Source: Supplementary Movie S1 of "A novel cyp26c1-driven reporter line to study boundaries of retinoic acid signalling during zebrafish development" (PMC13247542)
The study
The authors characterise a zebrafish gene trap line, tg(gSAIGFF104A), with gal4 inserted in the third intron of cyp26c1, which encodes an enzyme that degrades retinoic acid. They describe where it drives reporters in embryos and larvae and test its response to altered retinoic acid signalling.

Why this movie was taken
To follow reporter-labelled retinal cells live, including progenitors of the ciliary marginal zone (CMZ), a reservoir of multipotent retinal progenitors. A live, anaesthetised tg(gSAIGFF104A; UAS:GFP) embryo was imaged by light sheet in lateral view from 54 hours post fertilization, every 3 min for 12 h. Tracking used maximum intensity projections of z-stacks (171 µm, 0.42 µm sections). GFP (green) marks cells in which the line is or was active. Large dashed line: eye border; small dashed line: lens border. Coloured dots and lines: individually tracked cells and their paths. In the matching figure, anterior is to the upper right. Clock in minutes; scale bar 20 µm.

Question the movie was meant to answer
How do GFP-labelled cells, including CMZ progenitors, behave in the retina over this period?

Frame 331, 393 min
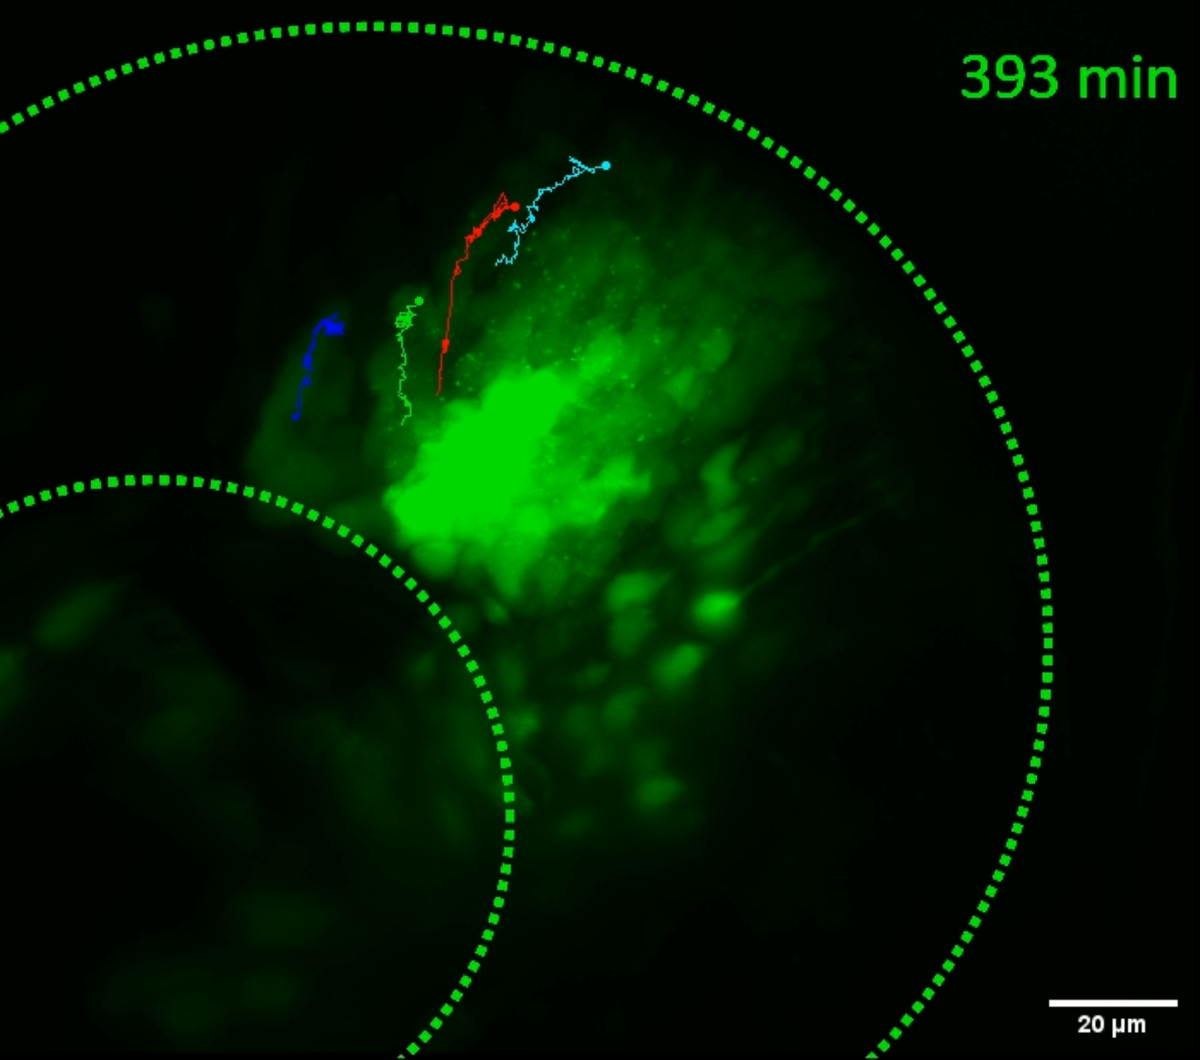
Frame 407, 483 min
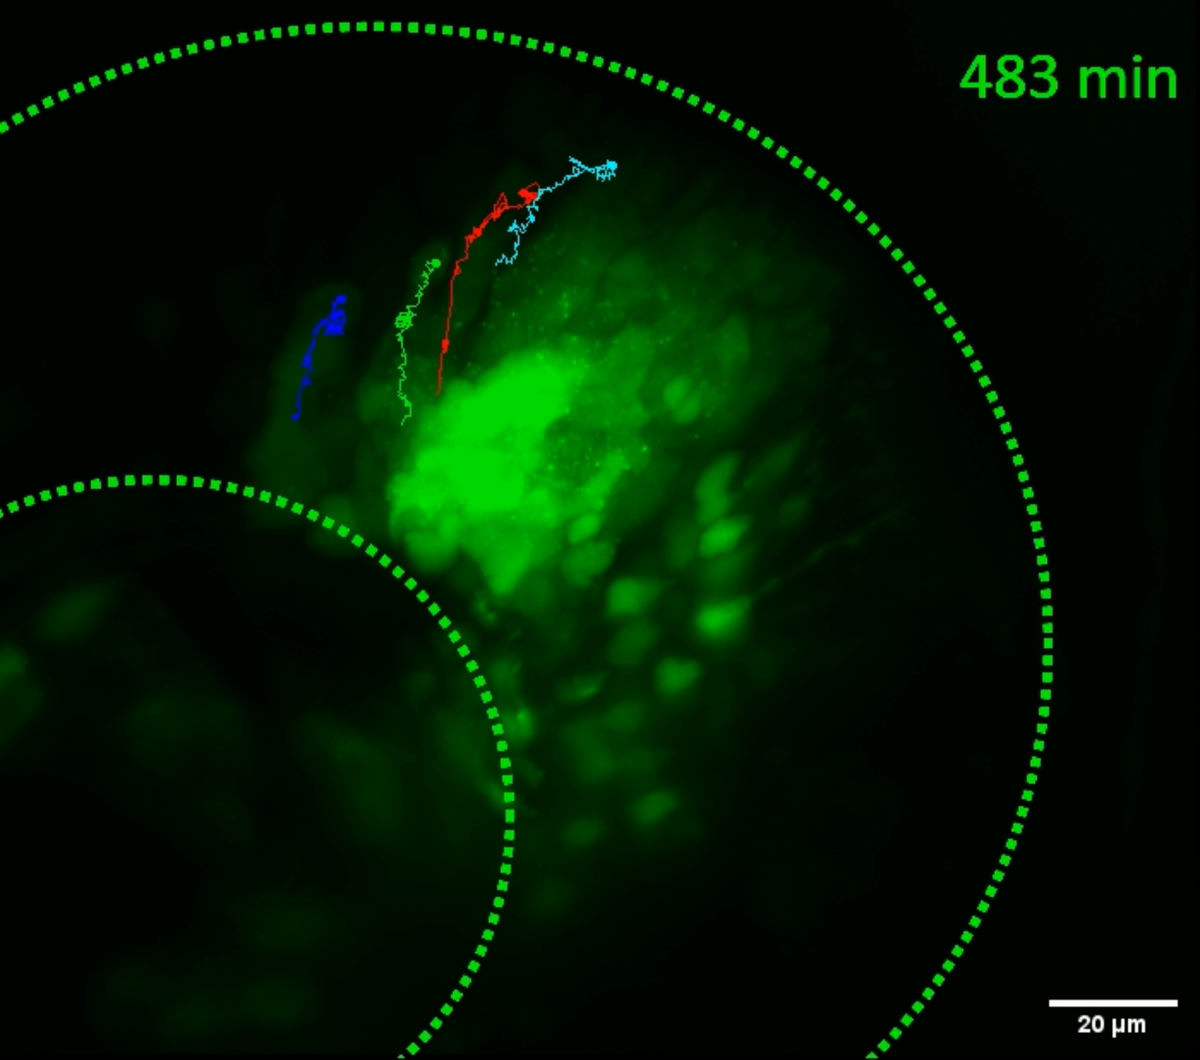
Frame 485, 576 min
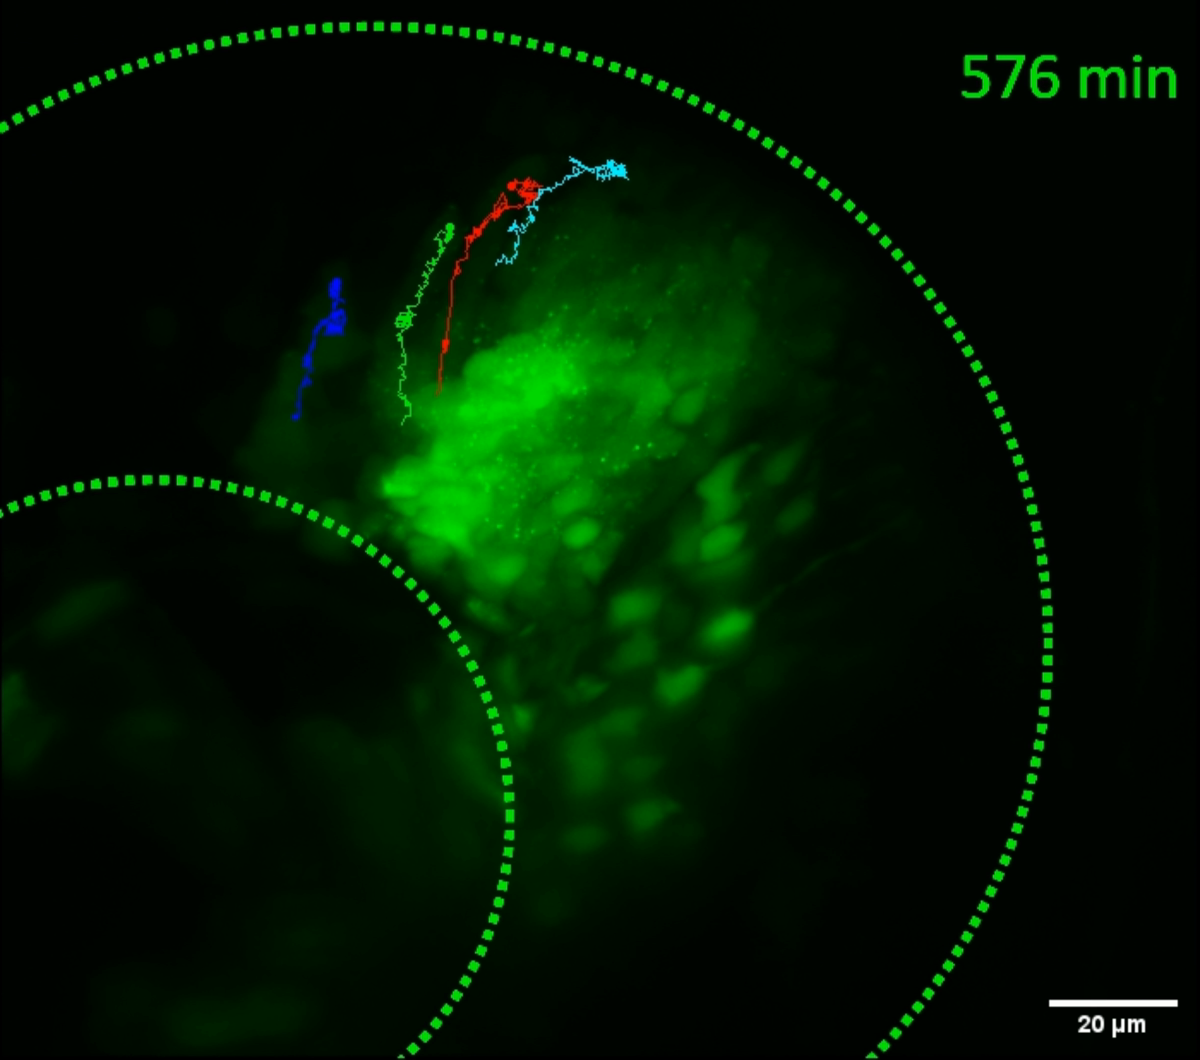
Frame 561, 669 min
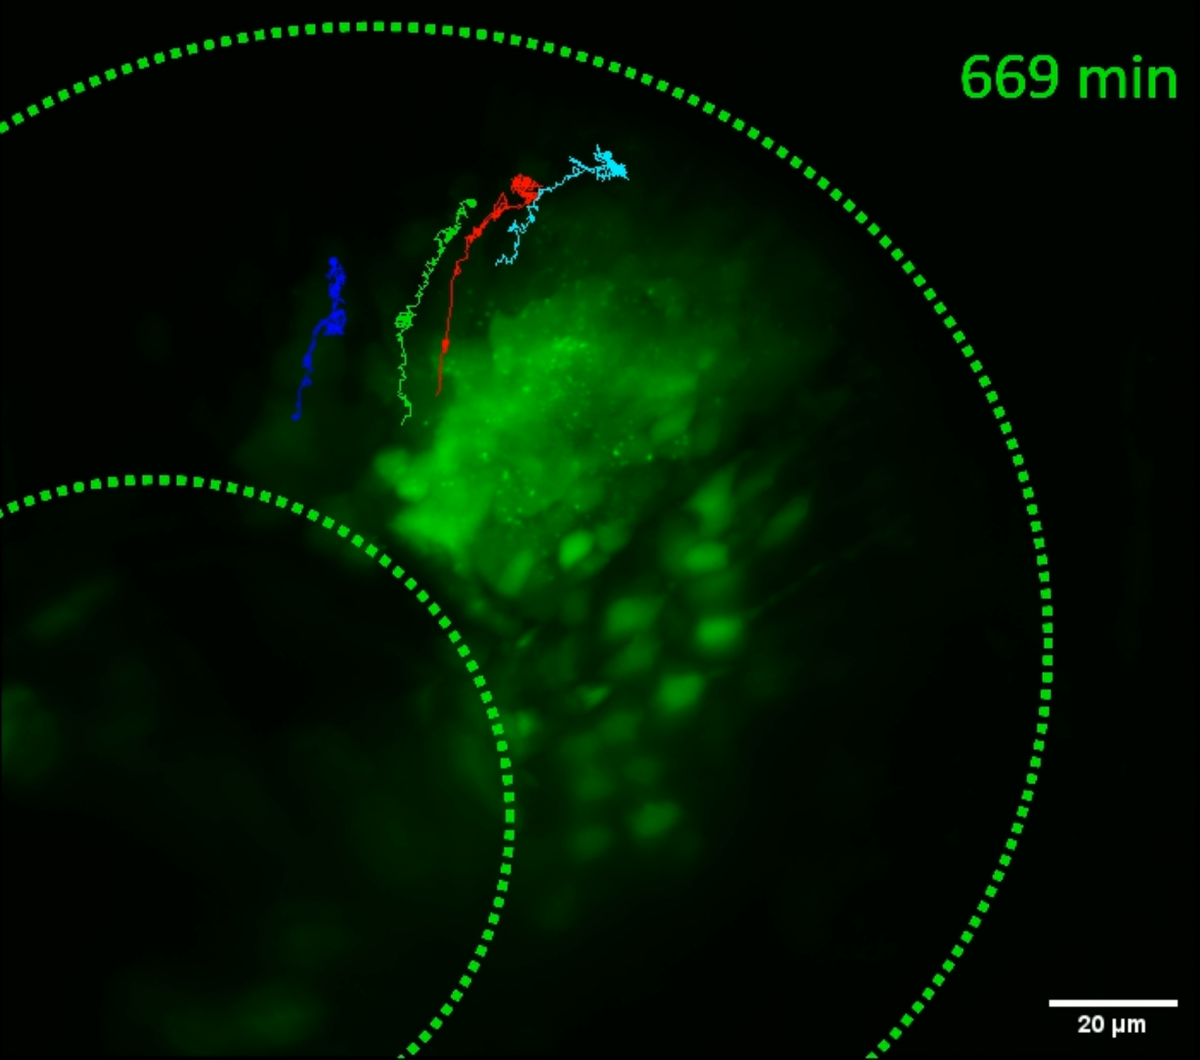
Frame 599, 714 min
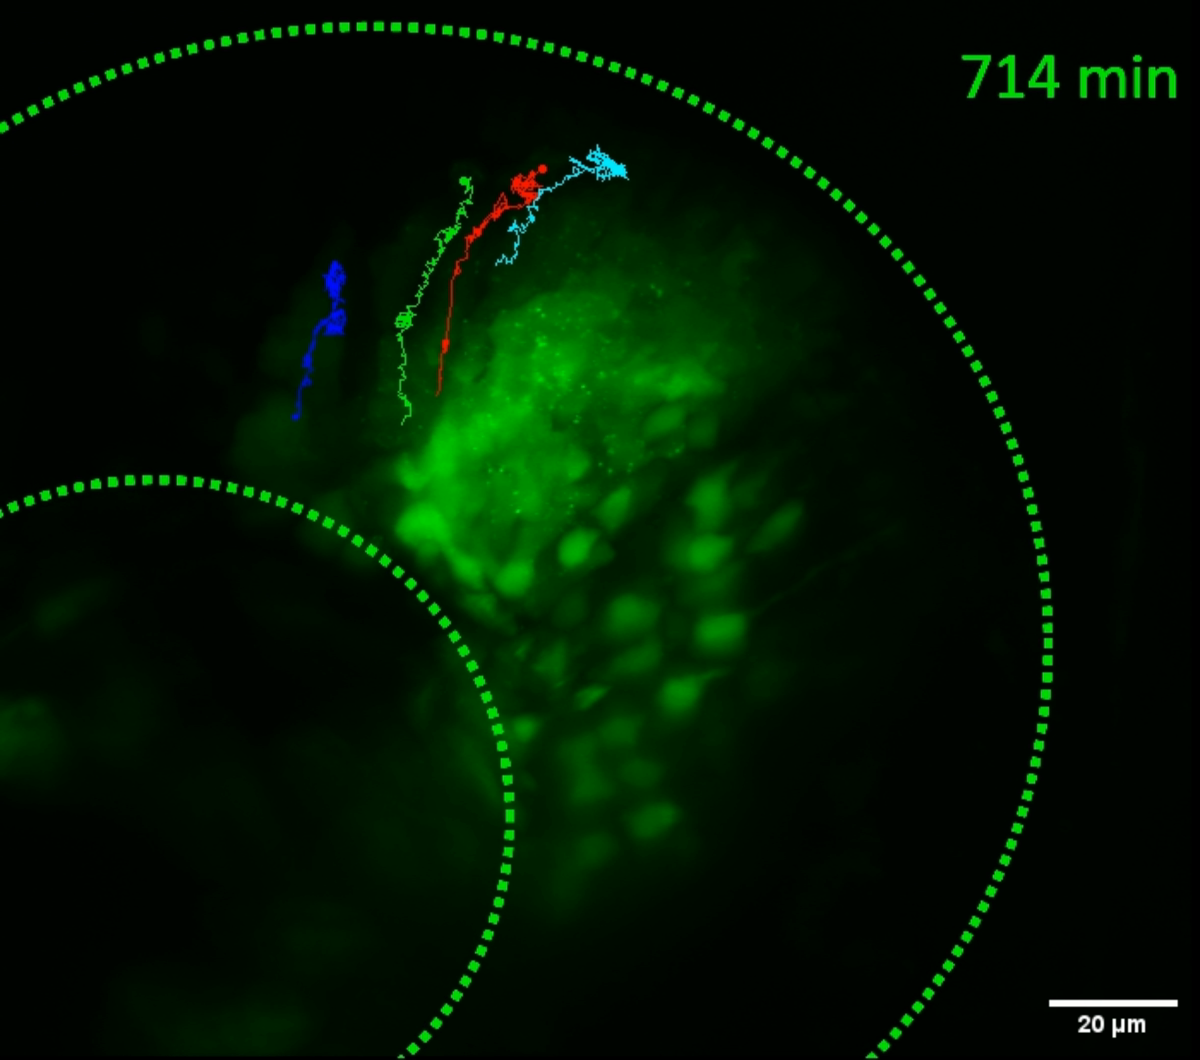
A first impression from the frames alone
Probable division in the labelled rim beside the lens, possibly not at the apical surface. Seen: a cell rounds into a mottled ball about 8 µm across, is two lobes by frames 561-564, and is a tapered dimmer pair by frame 581. Known: most zebrafish retinal progenitors divide at the apical surface, away from the lens. Inference: the line labels cycling CMZ cells late in the movie. If this cell lies on the lens-facing side in depth, its division would be non-apical. The retina folds at the rim, though, so an apical position is still possible in projection.

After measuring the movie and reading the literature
Labelled cell beside lens probably divides once
Late in the movie one green cell near the lens-side edge of the labelled retina rounds up and, within about three minutes, becomes two lobes side by side, which looks like an ordinary progenitor division; the flat projection cannot show whether it took place away from the usual (apical) surface.

The ciliary marginal zone is the growing rim of the fish retina, so a dividing cell beside the lens is expected. The questions are whether this one cell divides, and whether it does so in an unusual place. The second cannot be tested: the movie is a maximum projection without depth or an apical marker.

What is seen (1 event, 1 cell). The 600 frames are 243 distinct images at 3-min steps plus duplicates. A lobe on the lens-side edge of the bright core shortens and becomes a rounded, mottled body about 8 µm long at f539-549. At f554 (660 min) it is one body with a dark oblique band; at f556 (663 min) it is two lobes about 5 µm apart, side by side around the rim (73-85° from the lens radius). The patch then merges, tapers and dims by f584. The split is the largest of 80 step changes at that spot, without drift; the cleft is near zero before and persists after; summed GFP is similar across it. So the description holds, with corrections: the split begins at f556, and the cell lies about 10-12 µm from the drawn lens line.

What went against it. Mottle contrast is not above the same spot's baseline. Mask size and roundness were similar at f501-511. Cleft depth is just as large in control windows holding several cells, one profile line lacks the f561 trough, the lobes differ in brightness, and images flicker.

Meaning. Mitosis of one labelled progenitor is the best inference (about 0.72). Two overlapping cells separating in projection is the main rival (about 0.18).

The non-apical suggestion is not supported. The retina folds at its rim, so the apical surface can appear near the lens. Published 3D imaging found the vast majority of more than 150 CMZ divisions apical, with free orientation outside the most peripheral row. Non-apical mitoses do occur at 48-60 hpf, so the idea is possible, but no pixel favours it.

The source paper. It tracks the movement of four other cells; text, Figures 4 and 5 and Table1.docx do not report this division. No second clear event was found on the rim, so there is no rate and no claim about the labelled population.

Verdict: a real shape change, probably an unreported but ordinary progenitor division. Reslicing the original z-stack at x about 395, y about 483 px, 639-672 min, would settle both points.

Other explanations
1. Two overlapping cells separating in projection, about 0.18. For: MIP, unequal lobes, lower-right lobe abuts the core. Against: one rounded outline over f539-554, two within 3 min, summed GFP similar. Only the z-stack can exclude it. 
2. Dying cell, about 0.06. For: mottle, later loss of nearly half the signal in the window (264 to 144). Against: no persistent fragments seen; mottle not above baseline. 
3. Focus or illumination flicker, or a transient protrusion, about 0.04. For: dim f529 and f551. Against: no drift, neighbour mean stable (145-153 over f549-569), cleft persists over many images. 
4. Non-apical mitosis: a sub-case of division, about 0.05-0.07. Non-apical mitoses exist at 48-60 hpf, but nothing here gives depth.

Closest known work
Nearest, opened: PMC4852496 (Wan et al. 2016). More than 150 CMZ divisions live in 5 dpf zebrafish, the vast majority apical; row 1 mainly radial, more central rows any orientation. Same: live division in the retinal rim. Differs: membrane reporter, 3D, older larvae. Our one near-circumferential axis is compatible and proves nothing. 
Opened: PMC5249142 (Anillin-eGFP). Apical and non-apical mitoses at 48-60 hpf, including horizontal-cell and Müller precursors; cycling cells in the CMZ. Same: stage. Differs: cell-cycle reporter. 
Search result only, not opened: PMC5356445 (non-apical progenitors); PMC4852494 (Gdf6a, retinoic acid and the CMZ). 
Left as new: only that one cell of this reporter line probably divides in this movie.

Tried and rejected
Mottle as a sign of mitosis: not above the spot's own baseline. Threshold area and roundness: contaminated by the touching core and equally large at f501-511. Two-lobe fits before f556: hit bounds. Cleft depth compared across spots: non-specific, because control windows hold several cells; only its change over time at this spot is used. Search for more rim divisions: none clear. First lens-fit script failed and was redone.

